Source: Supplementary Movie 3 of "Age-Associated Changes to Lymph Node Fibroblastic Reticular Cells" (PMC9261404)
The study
The authors compare lymph nodes of young (2-3 months) and aged (16-20 months) mice, asking whether the tissue environment affects naïve T cells.

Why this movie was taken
It is one of three live-imaging examples (young slice; aged slice with much collagen; aged slice with less collagen), and should be the last. CD8+ naïve T cells from young EGFP mice (green) were injected into a wild-type host 24 h before an inguinal node was cut into live 300 µm slices, kept at 37°C. Cyan is label-free second-harmonic signal from collagen, which the legend uses to define the node capsule. Single panel: two-photon maximum projection through 40 µm. The stated interval is 15 s for 15 min, but the printed clock (h:min:s) runs from 0 to 16:57 over 60 frames, about 17 s per frame. Scale bar 100 µm.

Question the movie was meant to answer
How do the transferred T cells move in this slice, and does their movement differ with position relative to collagen?

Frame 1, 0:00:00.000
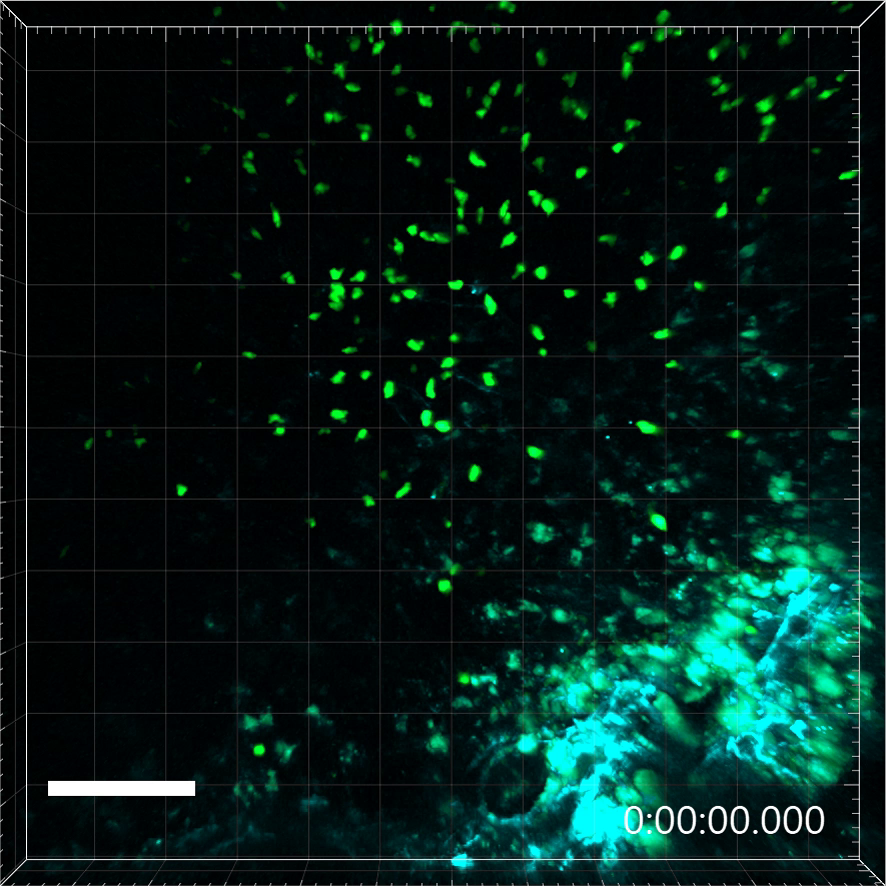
The EGFP-labelled cells are young naïve CD8+ T cells that have had 24 hours to leave the blood and settle in the host node. In other lymph nodes, such cells enter through high endothelial venules and crawl at roughly 10 µm/min along the fibroblastic reticular cell network. CCR7 ligands CCL19 and CCL21 sustain this crawling, which lets each T cell scan many dendritic cells for antigen. Because the T cells are young and the host is probably aged, the experiment asks whether ageing stroma and collagen alter this search.

Here the T cells are concentrated in a collagen-poor region, probably the T cell zone (paracortex), and thin out toward the dense collagen, where few can be identified with confidence. That collagen may be capsule or a fibrotic or medullary region; it partly encircles a dark round space, perhaps a vessel or a fat cell. The large, blurred bodies around it emit in both channels, so they are more likely autofluorescent cells, perhaps macrophages, than transferred T cells. Only faint collagen strands run among the T cells; the reticular cells themselves are unlabelled.

Many T cells are elongated or irregular, as crawling lymphocytes are, while others are rounder. Shape suggests polarisation, but one frame cannot show speed or direction.

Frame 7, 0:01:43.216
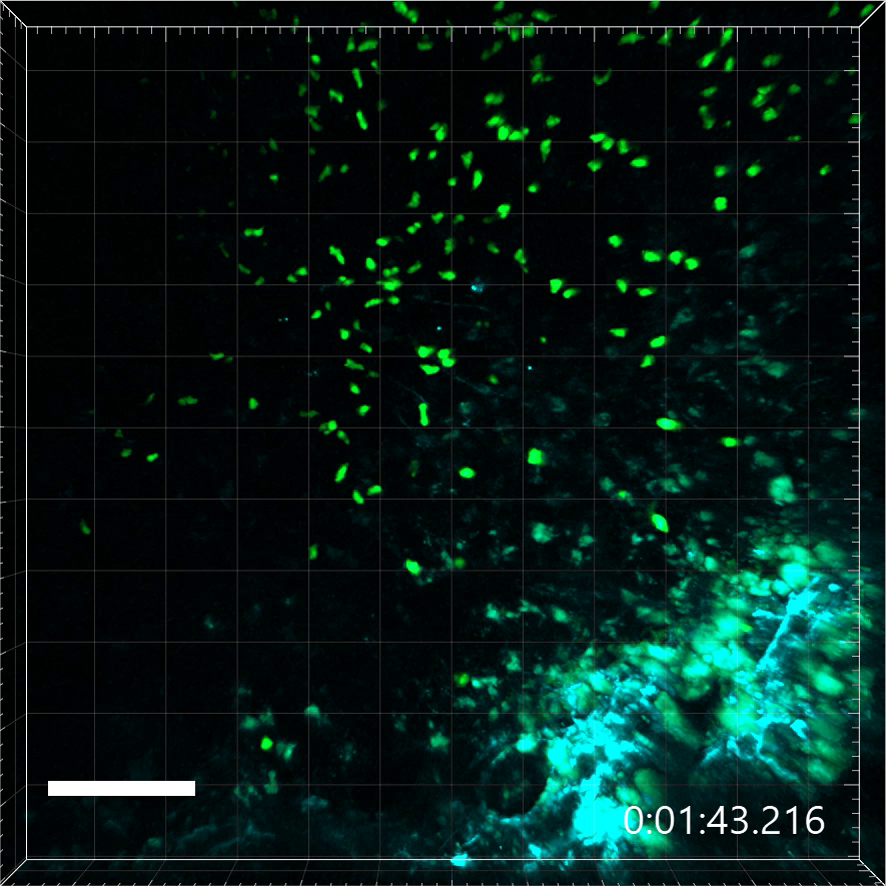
The young T cells are actively crawling through this node, so the host tissue still supports naïve T cell motility. Neighbouring T cells in the collagen-poor region change position and shape along differing paths, while the collagen and large autofluorescent bodies stay put; tissue drift therefore cannot explain the movement. The immobility of those bodies also fits resident cells such as macrophages.

Motility is uneven. One T cell on the collagen-facing fringe travels about 25 µm away from the collagen, roughly 14 µm/min in projection and within the range reported for naïve T cells in other nodes. Two others on that side barely move, perhaps pausing on a dendritic cell or lacking traction or chemokine cues. So few cells cannot establish a collagen effect.

Within the T cell area, several cells come together, but overlap in depth could mimic contact. Another bright cell dims and disappears, probably by crawling out of the 40 µm volume.

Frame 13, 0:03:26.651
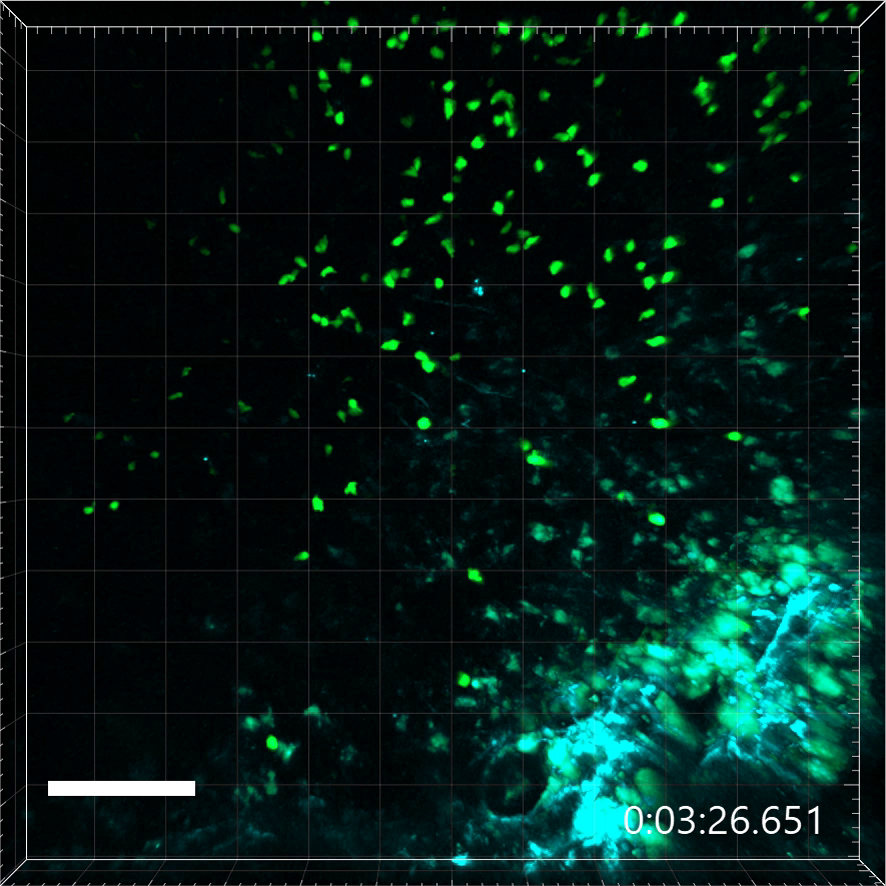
The young T cells keep switching between crawling and stopping, so their search is a series of short encounters rather than steady travel. The cluster noted earlier is transient: about four T cells line up, then separate within roughly a minute, leaving two touching or overlapping. They may have shared a reticular-cell path or a dendritic cell, but neither is labelled. Such brief encounters suit naïve cells without cognate antigen. Below the cluster, an elongated T cell shortens, rounds up and stays put for over a minute, as expected when polarity is lost during a pause.

Several EGFP-bright cells nearer the collagen shift only about 5 µm or less, while many deeper T cells rearrange. Yet one bright T cell well inside the collagen-poor area is equally still, so collagen proximity is not required for arrest. Another near-stationary cell abruptly disappears, probably leaving in depth, motion that projection hides.

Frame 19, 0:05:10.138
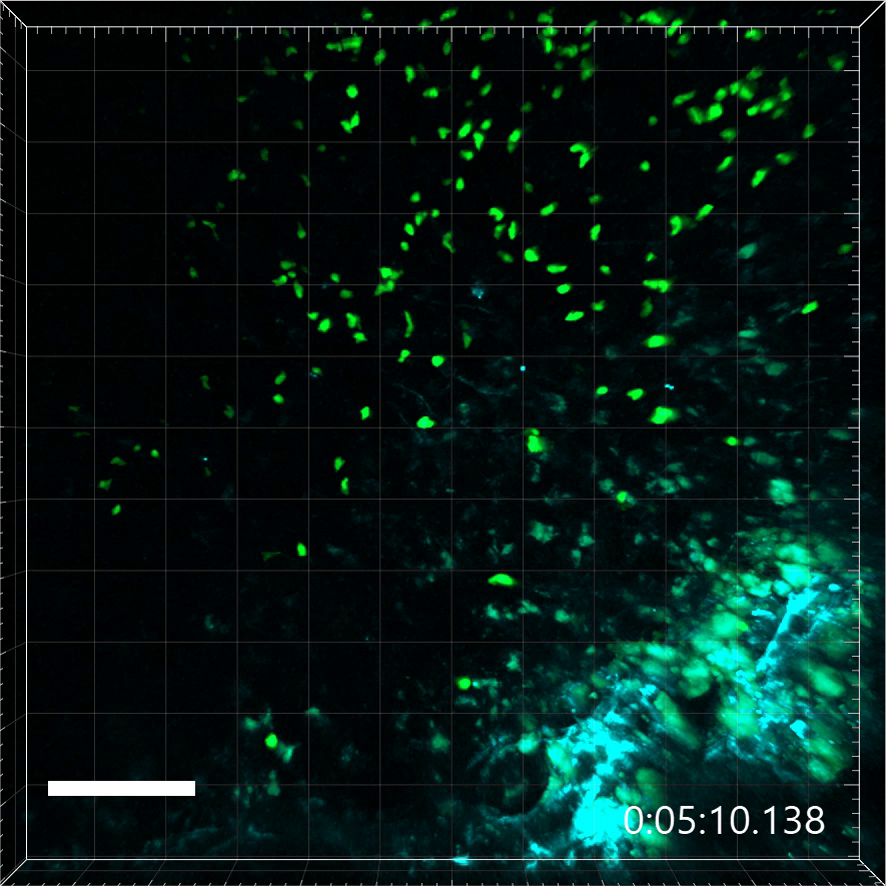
T cells near the collagen are not locked in place, which weakens the impression that collagen proximity simply halts them. One cell on the collagen-facing side stretches out, then travels about 18 µm in 103 s, near 10 µm/min in projection, so it has re-established a front and rear and has enough traction. A second bright cell, motionless until now beside the dense collagen, sets off and covers about 25 µm away from it in little over a minute. It ends against a small cell that has not moved, and only one round cell can then be made out there; it has probably stopped beside or over it, or slipped out in depth. Arrest near collagen can therefore end within seconds, and perhaps resume. Two rounder cells at the collagen border still hardly move, so pausing there varies from cell to cell.

Deeper in, the two cells left touching after the earlier cluster separate to about 23 µm, again a brief encounter. Another pair stays together throughout, perhaps sharing an unlabelled dendritic cell or simply overlapping in depth. One T cell keeps reshaping without travelling, probably probing locally, whereas the bright arrested cell noted earlier remains nearly fixed.

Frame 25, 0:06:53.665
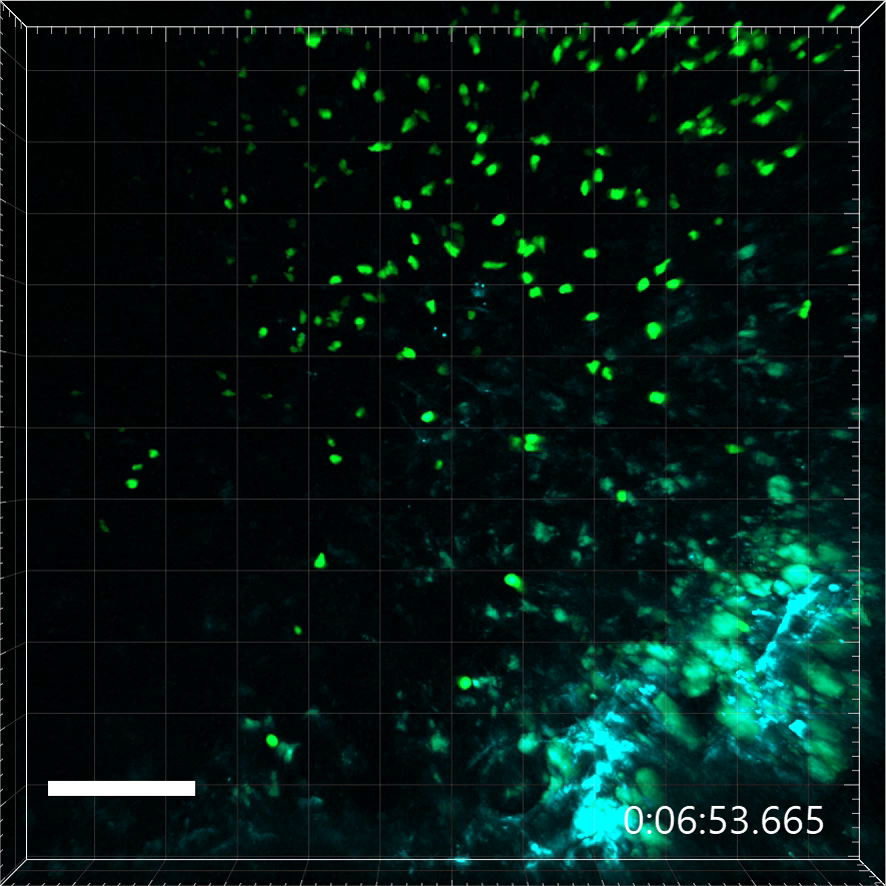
The T cells behave as independent crawlers, with no sign of a shared flow or a common pull away from collagen. Two neighbours in the T cell area move apart, from about 20 to 40 µm. One goes away from the collagen at about 16 µm/min in projection, while the other first lingers, then advances about 8 µm net on a heading roughly parallel to the collagen edge. Probably each follows its own path along the unlabelled reticular network.

On the collagen-facing fringe, speeds form a range rather than two classes. One T cell covers about 24 µm and ends almost touching another. A large, bright cell creeps about 12 µm in small, steady steps, and a cell farther along the fringe glides about 15 µm.

The two round cells at the collagen border again stay fixed. Known naïve T cell contacts with dendritic cells usually last only a few minutes, so a routine pause is becoming less likely; they may be trapped, damaged or not T cells at all. The bright cell deeper in also remains arrested, so stillness is still not confined to collagen.

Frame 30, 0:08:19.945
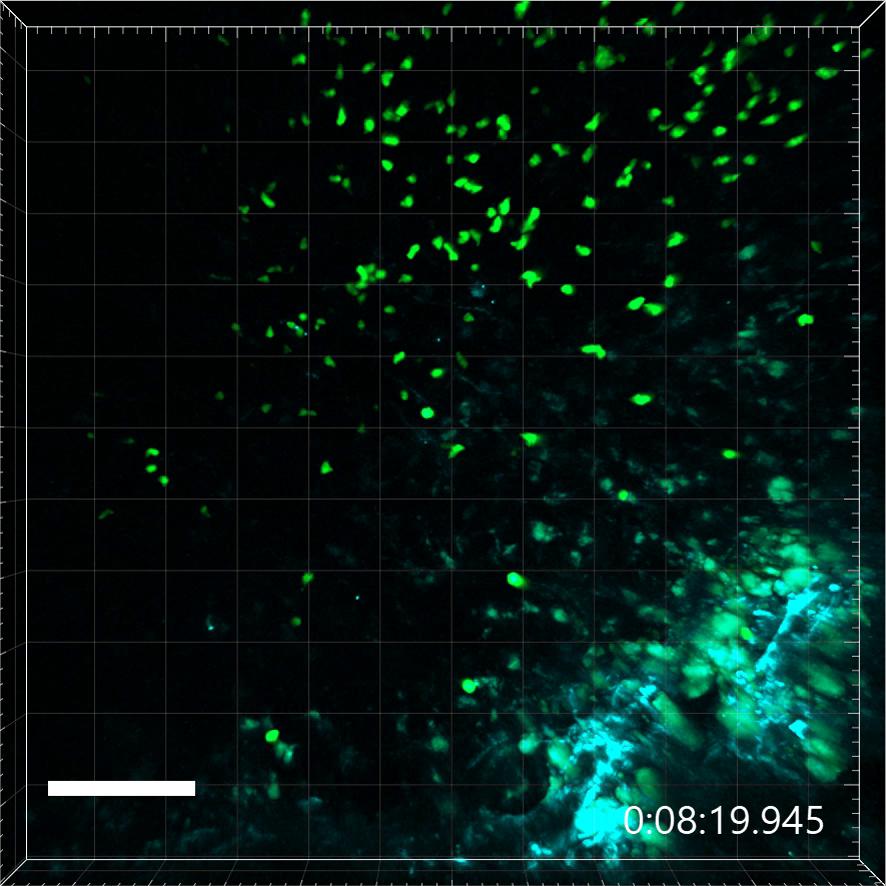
T cells now gather and meet as well as scatter, as expected when many independent crawlers share routes. In the collagen-poor area, about four or five T cells converge from separate positions and form a tight group by the last 20 to 35 s. A dendritic cell or network junction could hold them briefly, but overlap in depth remains possible.

Nearer the collagen, two T cells approach from opposite directions, narrowing their separation from about 31 to 13 µm. One moves away from the collagen at roughly 10 µm/min in projection while the other moves toward it at about 9 µm/min, again arguing against a shared pull. A neighbouring T cell elongates and creeps about 11 µm.

The round cells at the collagen border still barely move. The bright deep cell also stays put, having kept within about 6 µm since the start, so its arrest is lasting rather than a brief pause. Another T cell farther inside shifts only about 2 µm, which over 86 s could be either. Immobility therefore occurs well away from dense collagen.

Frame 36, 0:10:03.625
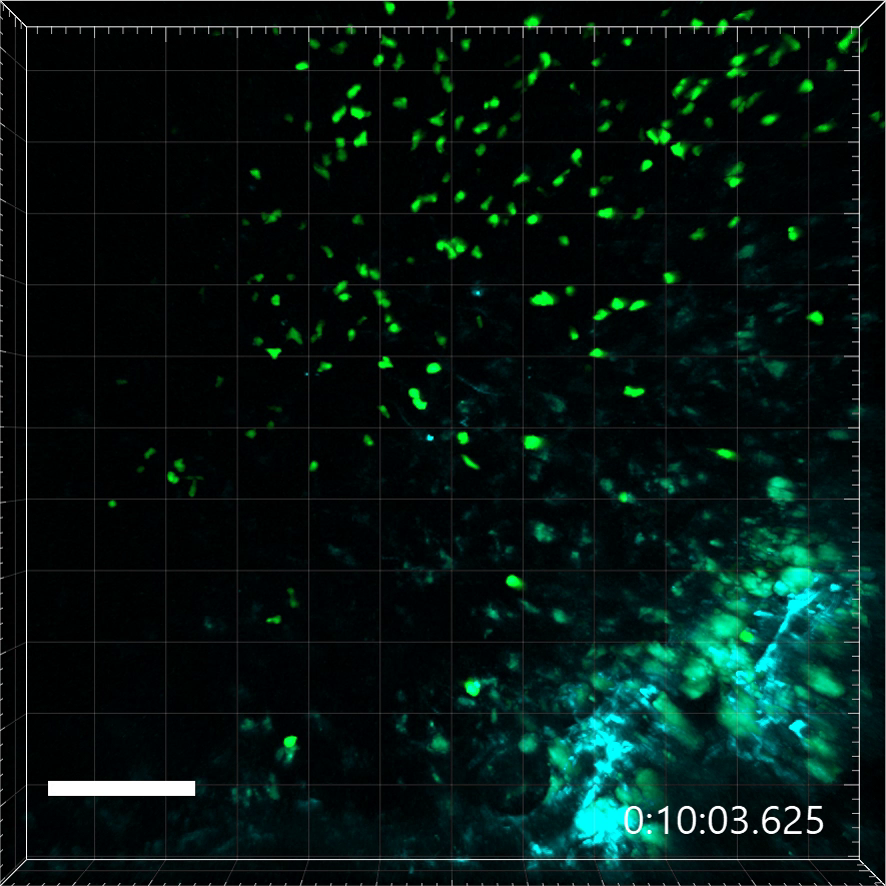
The T cells' encounters are still temporary, as expected of naïve cells searching without cognate antigen. The tight group reported last time holds together, then loosens over the last 35 s, so it lasted about two minutes at most. Close by, another three or so T cells converge and remain grouped, so meeting and parting continue side by side.

Nearer the collagen, the two T cells that had approached each other do not touch or turn back. They now travel the same way, 11 to 14 µm, keeping about 13 µm apart, while a third emerges beside the leader. They may share an unlabelled reticular path. Another bright T cell creeps about 16 µm toward the collagen.

Two round cells at the collagen border remain fixed, but another rounded bright cell beside weaker collagen creeps steadily for about 13 µm, so roundness alone does not mean arrest. Deeper in, the T cell that rounded up below the early cluster, and had drifted only slowly for about seven minutes, shifts several micrometres as a neighbour joins it; its pause may be ending. The lastingly arrested bright cell does not move; instead it shrinks and dims in place at the end, probably slipping out of the imaged volume.

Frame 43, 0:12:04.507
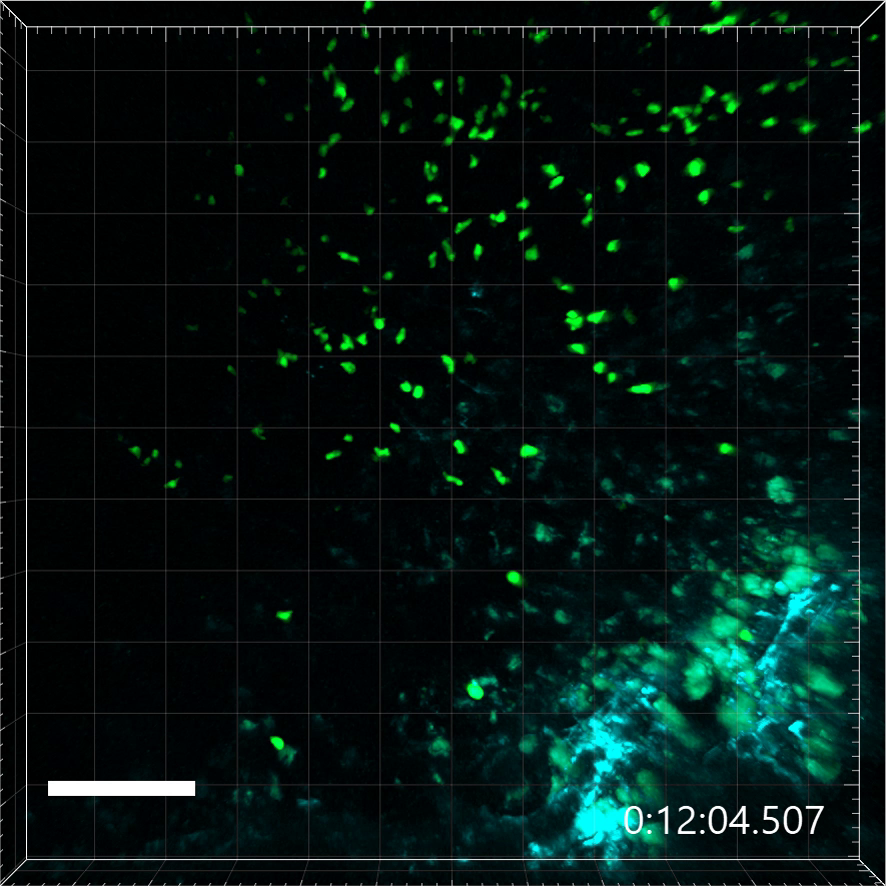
The T cells are still mixing, apparently along shared routes, and one fringe group continues from the last note. The three T cells travelling together there keep creeping in the same direction while a large, bright body, perhaps two cells, comes toward them. A gap of nearly 40 µm closes into a chain of almost touching cells by the end. A shared reticular path or an unseen dendritic cell could bring them together, though their identities become uncertain as they merge. A neighbour creeps about 13 µm, then stops beside them.

Deeper in, a compact group of three or so T cells spreads apart within about a minute. By contrast, the T cell leaving its long pause keeps its new neighbour for the whole two minutes, and the two creep about 8 µm together, so encounter lengths vary.

Shape and travel separate again: one fringe T cell stretches out while advancing only about 5 µm. The deep arrested cell and one round cell among the scattered bodies near the collagen both fade out without travelling, probably leaving in depth, so some stillness in projection may hide movement. Of the cells near dense collagen that can be followed, all are slow, about 4 µm/min or less, against a typical 6 to 7 deeper in. That fits slower travel there, though only six cells count.

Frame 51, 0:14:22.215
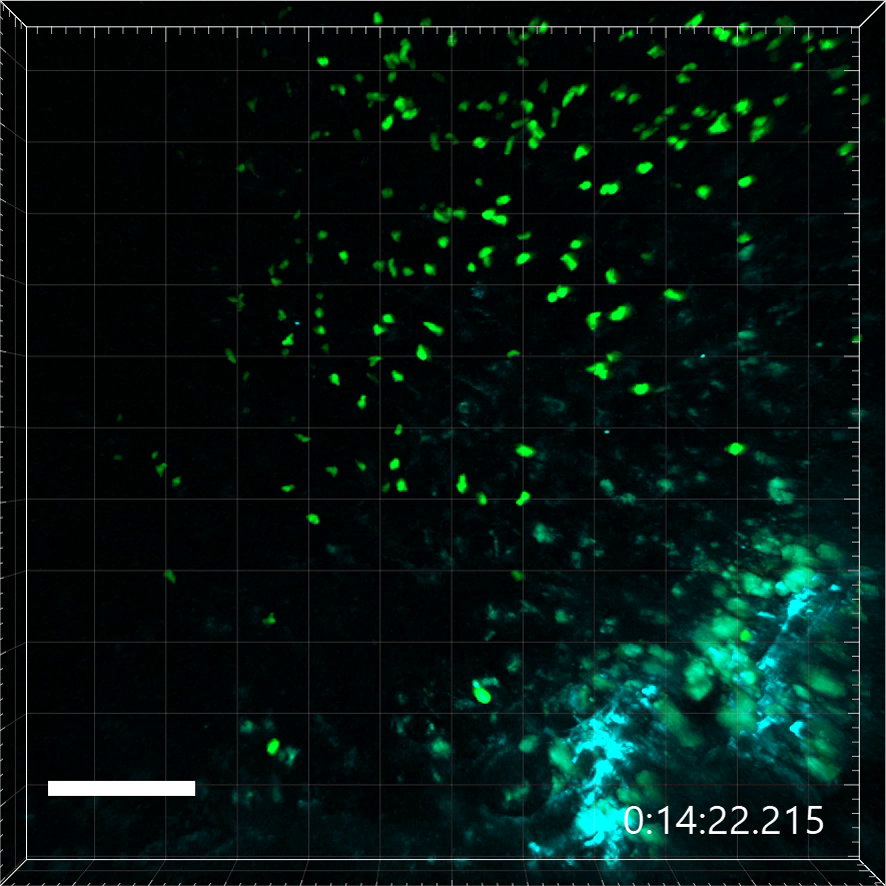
The T cells' shared meeting again breaks up, so even the chain on the fringe was a temporary gathering. Two cells in its upper part stay overlapped for over a minute, then part to about 17 µm. Lower down, one T cell creeps about 17 µm to join a neighbour and is still beside it at the end. At the chain's end, the stretched T cell shortens and rounds up almost in place, so here elongation did not lead to travel; it may have been probing or tethered.

Closer to the collagen, one bright round cell dims steadily with little sideways shift. Bleaching is unlikely, because other cells stay bright; it probably moves in depth, though loss of EGFP from a dying cell is possible. Some cells called still may therefore be moving unseen. Another T cell emerges in the sparse, collagen-poor tissue and travels about 20 µm at roughly 10 µm/min, while a rounded cell at the dense collagen stays fixed.

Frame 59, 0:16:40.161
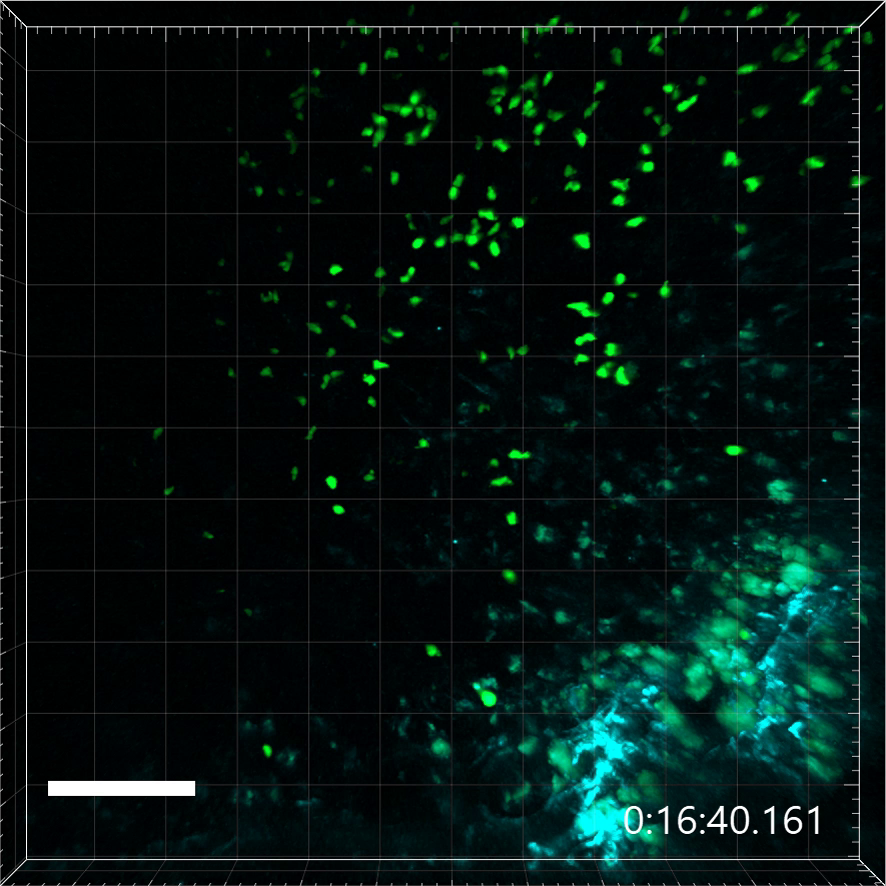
The T cells keep cycling between pausing, crawling and brief gathering to the end. Deeper in, about six converge into a tight group, then spread into a looser band within roughly a minute. On the fringe, the large T cell at the chain's end, probably the one that had just rounded up, holds nearly still for over a minute, then stretches and joins its neighbours, about 16 µm away from the collagen overall. Its rounding was therefore a reversible pause, not loss of motility.

Nearer the collagen, a dim cell, probably the one that faded earlier, brightens again almost in place, favouring movement in depth over death. Another EGFP cell emerges nearby in the last 35 s, and a third creeps about 15 µm toward the collagen. A round cell at the dense collagen and another beside weak collagen stay fixed. The five cells that can be followed within about 130 µm of the dense collagen make at most 2.5 µm/min net, against about 5 typical deeper in. T cells there are sparse and mostly slow; with so few, this interval suggests rather than proves a positional effect on speed.

